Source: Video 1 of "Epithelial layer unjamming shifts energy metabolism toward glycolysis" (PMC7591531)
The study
The authors grow confluent MDCKII (dog kidney epithelial) monolayers inside a rectangular PDMS mask on collagen-coated polyacrylamide gel (9.6 kPa). They measure cell movement, shape, traction forces and metabolic indicators with the mask in place and after it is lifted.

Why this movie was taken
It shows the confined condition, with no barrier lift, for comparison with layers whose barrier was removed. The cells stably express Peredox-mCherry-NLS, a redox sensor located in nuclei, so nuclei are bright in fluorescence; the movie legend does not say which sensor channel is shown. The same region is shown in phase contrast and in fluorescence, apparently one after the other; a title card opens the phase part. The left side is the centre of the cell strip; the cell-free area at right is the PDMS barrier. 20x objective; scale bar 100 µm. The last frame's clock reads 04:45, probably hours:minutes; the frame interval is not stated.

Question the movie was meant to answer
How do cells in the confined layer behave over time, in position and shape, from the centre to the barrier?

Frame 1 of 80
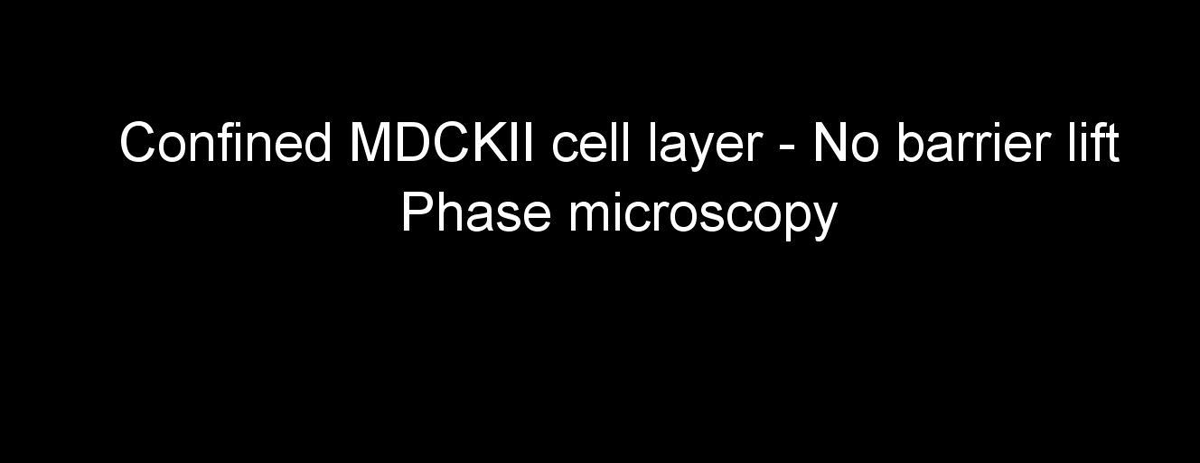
MDCKII cells form a one-cell-thick epithelium. E-cadherin junctions join each cell to its neighbours and couple their contractile actomyosin cortices, while integrins grip the collagen on the gel and transmit traction to it. A cell's shape and movement therefore depend on its own contractility and protrusion, on the pull of its neighbours, and on the space available. In other MDCK layers, cells at a free edge extend lamellipodia and draw followers outward, whereas crowded cells move slowly and exchange neighbours less often. Here the PDMS wall denies the edge cells free space, so this is the baseline against which barrier release can be judged: does the layer stay put, or do cells still shuffle and change shape, and does that differ between the strip's centre and the wall?

Movement and contraction consume ATP, which links mechanics to metabolism. Peredox reports the cytosolic NADH/NAD+ balance, an indicator tied to glycolysis; its nuclear targeting samples a pool that exchanges with the cytosol and also marks each cell's position. One channel's brightness alone would not give the redox ratio.

No cells are visible yet: this title card only announces the confined layer in phase contrast, so its density, shapes and motion remain unknown.

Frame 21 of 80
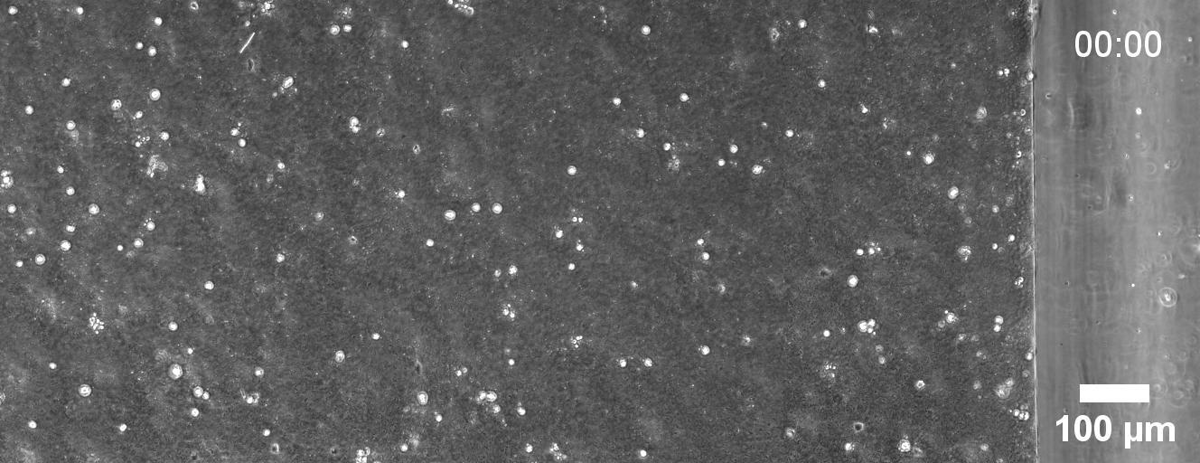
At time zero the MDCKII cells form a closed sheet, packed continuously from the strip's centre to the PDMS wall about 1.5 mm away, with no gap that phase contrast can resolve. The cells at the margin stop along a straight line against the barrier, and no lamellipodia or leader-like fingers reach past it. The wall, not the cells' own protrusion, therefore sets the edge. Individual borders are hard to see, as expected when tightly packed cells offer little phase contrast, so cell shape cannot be judged yet.

Scattered over the sheet from centre to wall are round, highly refractile bodies, many roughly 8–14 µm across, and some granular clusters. Most are probably dead or extruded cells lying on the apical surface, the clusters perhaps apoptotic fragments; some could be cells rounded for mitosis. In other MDCKII layers, crowding drives live cells to extrude and then die (PMC12571905), which relieves excess density while neighbours close the gap. This single time point shows neither extrusion nor movement, only the starting state.

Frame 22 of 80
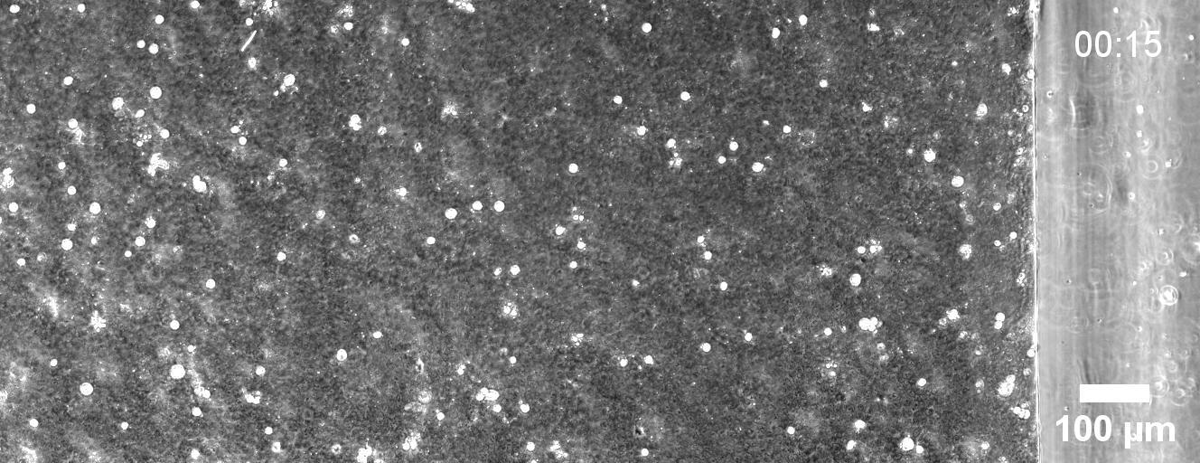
The MDCKII layer stays put over its first 15 minutes. The cell margin still ends along the same straight line at the PDMS wall, with no protrusions beyond it and no gap opening behind it, as expected when edge cells have no free substrate to spread onto. Nearly all the rounded bodies, from centre to wall, keep their places relative to one another, shifting only a few micrometres, and features in the barrier shift similarly. If these bodies ride on the sheet, there is little bulk flow, although slow local shuffling of the cells beneath could go unseen. One body near the wall moved about its own diameter relative to its neighbours, probably because it is loosely attached.

Most bodies remain rounded, which fits dead or extruded cells but does not yet exclude mitosis, since that can last longer than this interval. The stronger mottling is not evidence of cell shape change, because the cell-free barrier brightens too.

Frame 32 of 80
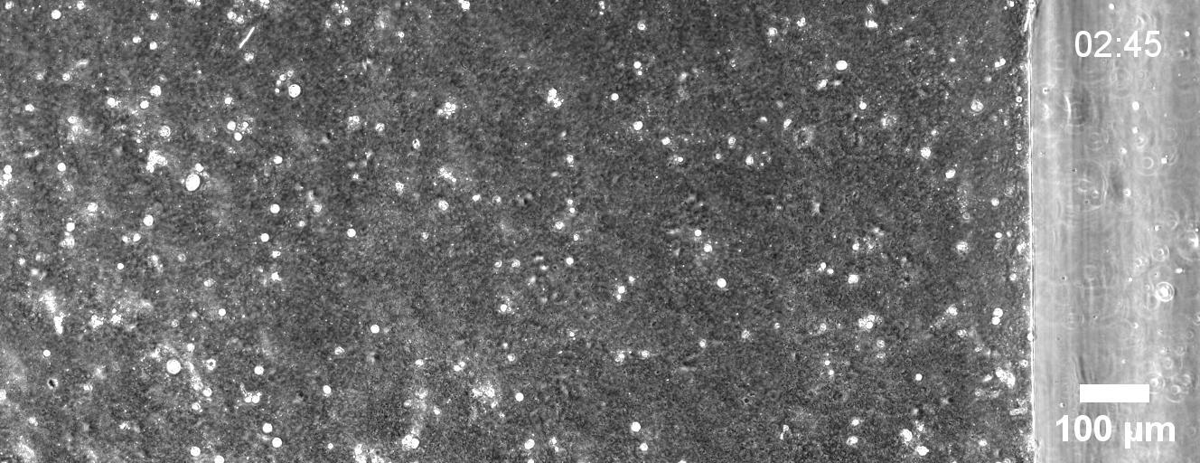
The confined layer still goes nowhere as a sheet, but individual cells are probably leaving it. After 2.5 h the margin remains straight against the wall. Most of the round bodies that can be followed have shifted only about as far as marks in the barrier, so this is mainly shared drift rather than cell migration. Slow local movements beneath them remain unresolved.

At some 15 or more separate sites, a spot in smooth epithelium turns dark-centred and ringed and becomes a bright body within about 15–30 minutes; at least five do so around 00:45–01:00. They are most frequent toward the strip's centre but reach to within about 300 µm of the wall. Many stay round through 02:45, which is long for mitosis, usually about an hour or less in MDCK cells, and none visibly divides, so apical extrusion is more likely. Neighbours would then contract actomyosin and seal junctions beneath; no gap is visible. Elsewhere, older spheres turn granular or dim, as expected if dead cells are breaking up. Cell loss might relieve crowding, but without visible borders or a count of divisions, density change cannot be judged.

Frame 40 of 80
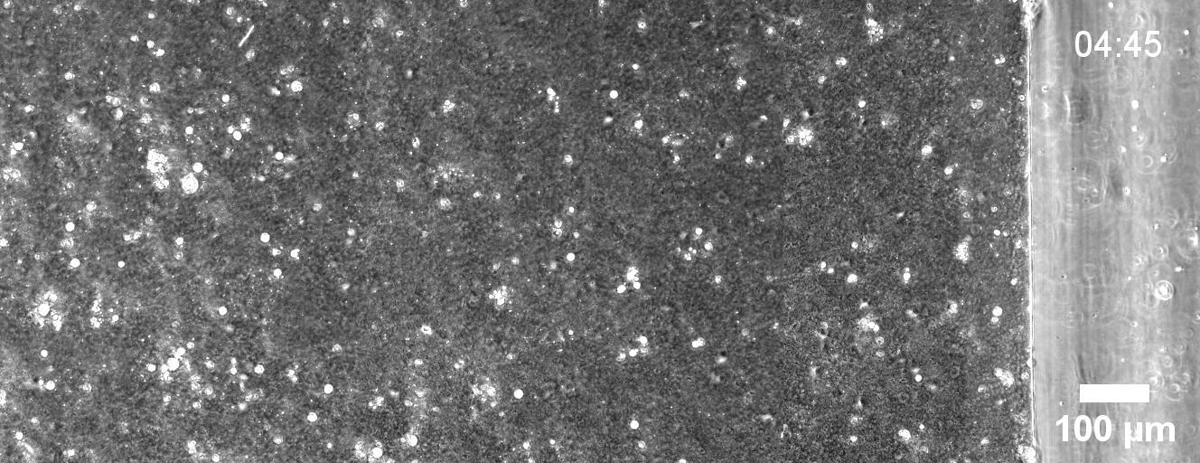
Confined in place for nearly five hours, the layer keeps shedding what look like dying cells, yet still does not advance. The margin remains straight at the wall, and most persistent bodies keep their positions from centre to barrier, arguing against bulk flow but not against slow shuffling beneath.

At about a dozen further sites, including a few within about 200 µm of the wall, dark-centred or ringed spots turn into bright bodies within about 15–45 minutes, then stay round or break into grains without visibly dividing. That repeats the earlier sequence and strengthens the case for extrusion over mitosis. Over the whole phase record such events are commonest in the quarter nearest the centre. Granular clusters also appear or enlarge, near the centre and about two-thirds of the way to the wall, mostly between 03:45 and 04:30. Some large bodies shrink or turn granular. Probably, caspase-driven blebbing breaks dying cells into fragments, although drifting debris could also collect there. No holes appear, so neighbours presumably maintain the seal. Cell borders remain unresolved, leaving shape change and any centre-to-wall difference in it unanswered.

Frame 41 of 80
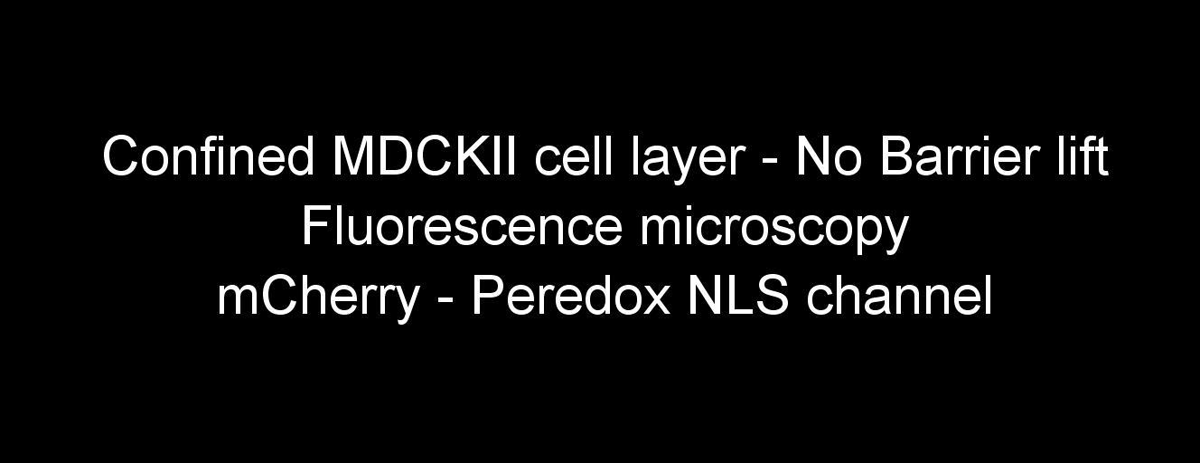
The layer does nothing observable here: this title card replaces the cells as the movie turns to their nuclei, so the phase record stands as the evidence so far. The card most likely means the sensor's mCherry signal. In Peredox, NADH and NAD+ compete for a Rex domain that alters T-Sapphire fluorescence, while the attached mCherry is largely redox-insensitive and normalizes for sensor amount. Brighter or dimmer nuclei should therefore be read as differences in expression, nuclear packing or focus, not in glycolytic state.

Nuclei can test what phase contrast left open. If neighbours slowly exchange places beneath the round bodies, nuclear positions should reveal it, from centre to wall. Dying cells would probably show condensed or fragmented nuclei, whereas at mitosis the sensor should spread through the cell as the nuclear envelope breaks down, then return to two daughter nuclei. Nuclear spacing can indicate crowding, but nuclear outlines are only an indirect guide to cell shape.

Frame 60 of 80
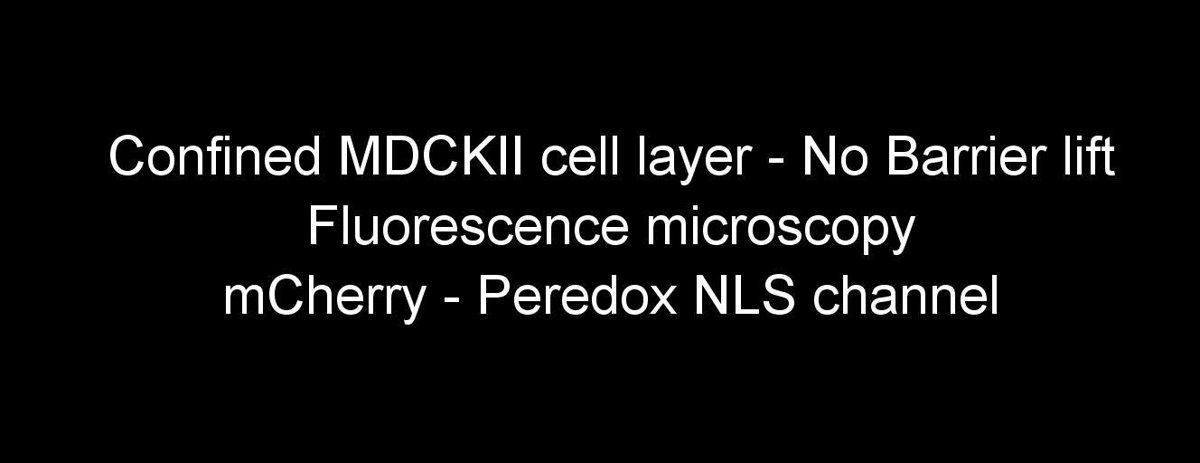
The MDCKII cells are still out of view, as the title card for the nuclear channel simply stays up, so this interval adds no evidence about their movement, division, death or redox state. No experimental time can be read from it either. The nuclear sequence that follows probably replays the same hours as the phase record, so anything it shows should be matched to those events by its clock and not treated as a later stage of the layer's life.

What stands is the phase result: a sheet held at the wall, without bulk advance, that probably loses single cells apically. Whether living cells shuffle beneath the round bodies, and whether they do so differently at the centre and the wall, remains open until their nuclei can be followed.

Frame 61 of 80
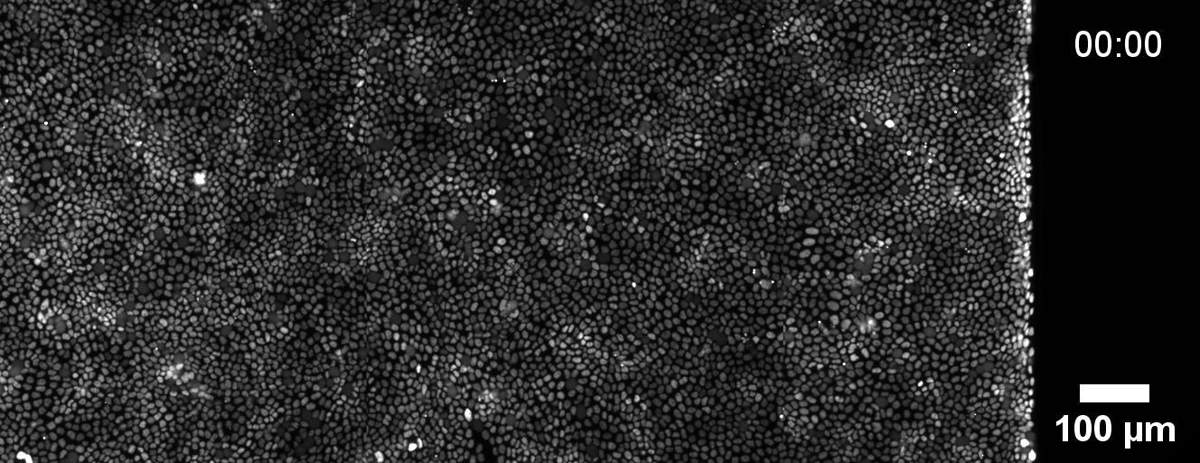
The nuclei now show the living sheet hidden in the phase record: a very tightly packed epithelium, near 6,000 nuclei per mm², in which crowding is patchy, with no obvious gradient from centre to wall. That is denser than the roughly 1,700–4,200 cells per mm² of other PDMS-confined epithelial colonies (PMC13494834). Patches of small, close nuclei lie among larger, more widely spaced ones, and their mostly oval outlines share no clear direction, so nothing suggests that cells are stretched toward the barrier. At the wall, nuclei form a narrow, bright band, probably because cells pile up or stand taller there. mCherry brightness cannot distinguish packing from expression, and says nothing about redox.

Dozens of dim, uniform discs, roughly 15–20 µm across and larger than neighbouring nuclei, lie scattered from centre to wall. They fit mitotic cells whose sensor has spread after nuclear envelope breakdown. Dying cells with leaky nuclei are the alternative; only return to paired nuclei would decide. A nucleus-free cleft lies at one margin of the field, a local exception to the continuous packing. The clock is back at time zero, so movement is still untested.

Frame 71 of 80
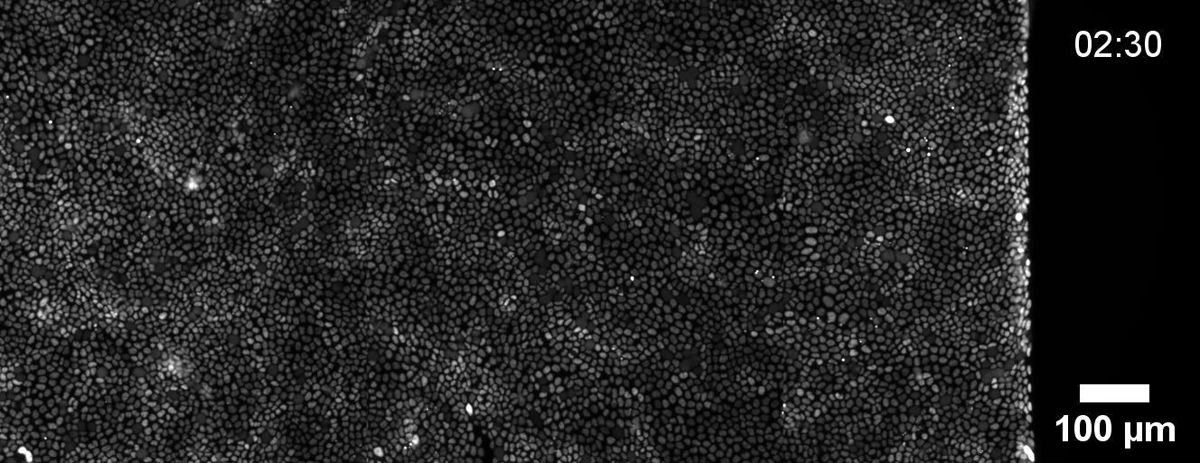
The confined epithelium is jammed in position but not quiescent: its cells divide from centre to wall while the sheet stays still. Over 2.5 h, recognisable groups of nuclei, including a cluster of large ones toward the wall, keep nearly the same places and neighbours, with shifts mostly under one nuclear diameter once shared drift is removed. Nuclei do not stream toward the barrier or elongate. Tight packing, adhesion and the lack of free space probably prevent sustained migration.

The dim discs are mitoses. A single nucleus gives way to a disc for about 30 minutes, the disc splits into two dim halves, and two small nuclei refill, as expected when the sensor is released and re-imported. Roughly 200 such discs arise, spread evenly, and the nuclear count rises by roughly 5%, so divisions outpace losses. The round bodies of the phase record behave differently: several form where a nucleus first shrinks to a compact, bright spot and then leaves the layer's focus, which favours extrusion of dying cells. A hazy bright patch near the wall fades around 01:30 while the refractile bodies above it turn granular, so dying cells, or light bent by them, may explain it. The cleft narrows but stays open. Sheet-wide dimming probably reflects bleaching or focus, not redox change.

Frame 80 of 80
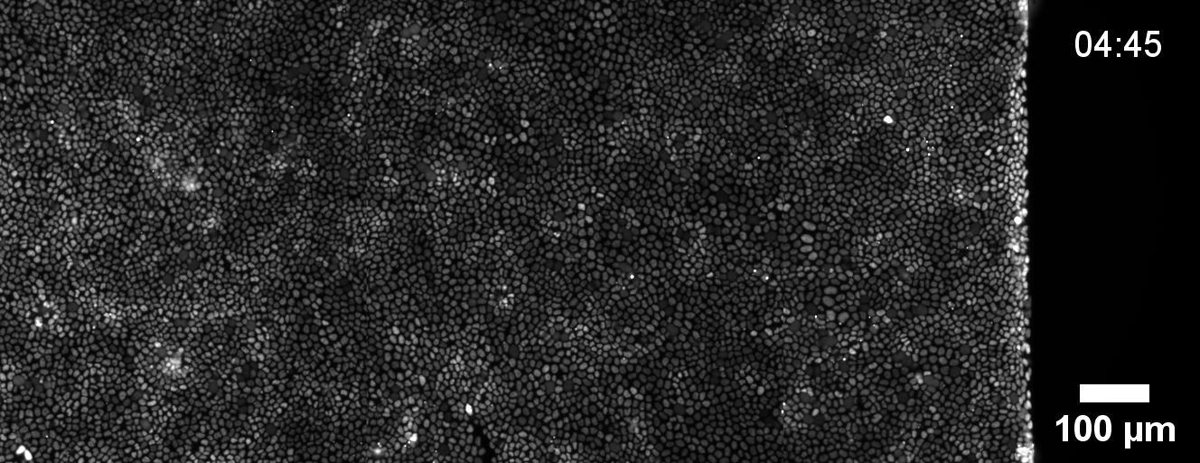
The confined epithelium stays jammed to the end while growing more crowded. Over another 2 h 15 min, the chain of large nuclei toward the wall and the patches of small, crowded ones keep their places and neighbours. Local motion, after shared drift is removed, is only about 0.2 µm per 15 minutes, and over the whole record patches of nuclei end about 2–5 µm from where they began, from centre to wall. Nuclei stay rounded to oval and line up no more than before, so cells probably lack both the room and the pulling asymmetry for directed migration.

Divisions continue across the sheet: new discs keep splitting into paired nuclei. The nuclear count ends about a tenth above its start (7–15% by most ways of counting), with a rise in every part of the strip, and nuclei become slightly smaller. Proliferation therefore exceeds extrusion, compressing cells into an area that hardly changes. Compact, very bright dots barely move or change for hours, fitting condensed nuclei of dead cells. Near the centre, a bright, speckled cluster appears between 04:00 and 04:30 where phase bodies gather, which fits dying cells there, although bodies lying above could also brighten nuclei beneath. The cleft has narrowed slightly but not sealed. Mean brightness partly recovers, arguing against steady bleaching as the only cause of the earlier dimming.

Nuclei cannot settle cell shape, nor mCherry metabolism.

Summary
The MDCKII layer is a crowded epithelium whose cells are known, from other work, to be coupled by cadherin junctions and anchored to collagen by integrins. Held by the PDMS wall, it is jammed in position yet still proliferates. In phase (00:00–04:45), its margin stays straight, no lamellipodia or fingers pass the wall, and most round bodies shift little more than marks in the barrier. The mCherry record, whose stage shifts match the phase record frame by frame and so cover the same hours, shows recognisable nuclear groups keeping their places and neighbours at 02:30 and 04:45.

Single cells change continually. From centre to wall, nuclei give way to dim discs for about 30 minutes, split and re-form as pairs: these are divisions, at least 300 in the field. At about 30 sites, more often toward the centre, dark-centred spots become long-lived bright bodies, several where a nucleus has just condensed; this fits extrusion of dying cells. None of the round bodies checked coincided with a mitotic disc. The nuclear count rises by about a tenth, so division outpaces loss. Tight packing and lack of free space probably block migration. mCherry alone reports no redox state.

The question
The movie answers this well for position and only indirectly for shape. From centre to wall, patches of nuclei end about 2–5 µm from where they began, less than one nuclear diameter in 4.75 h, with no streaming toward the barrier and no steady gradient in motion. Frames 21–40 show the stationary margin, and frames 61, 71 and 80 the preserved nuclear patterns. Nuclear elongation is the same at centre and wall and changes little (length about 1.45–1.5 times width), without marked alignment. Only the dense, bright marginal band and the more frequent extrusion toward the centre differ. Cell borders are unresolved, so cell area and elongation remain unmeasured. In the companion movie of a released layer, the front advances roughly 750 µm in 24 h, which supports the wall as the constraint here.

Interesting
First, a jammed sheet that keeps dividing. Density climbs from about 6,000 to 6,700 nuclei per mm² in under five hours, with no added area, so growth should build compression. I am confident of the divisions and of a rise, less so of its exact size (7–15% by most counting methods). Imaging every 2–3 minutes with a histone marker and a caspase-3 reporter would give both rates, and traction maps the pressure.

Second, divisions are spread evenly but probable extrusions cluster toward the centre. In other MDCKII layers, crowding selects cells with little energy for extrusion (PMC12571905), so the centre might be more compressed or less well supplied. I am moderately confident of the bias, from one field. Repeats with ATP and NADH ratio imaging would test it.

Third, a nucleus-free cleft narrows by about a fifth but never seals, although MDCK sheets usually close gaps. Phase shows no opening there, so it may be a gel crease or fold rather than a wound. Confocal sections with actin, ZO-1 and gel labels would tell. A cluster of large nuclei toward the wall also persists beside smaller ones; flatter or polyploid cells could explain it, and DNA-content measurement would distinguish them.

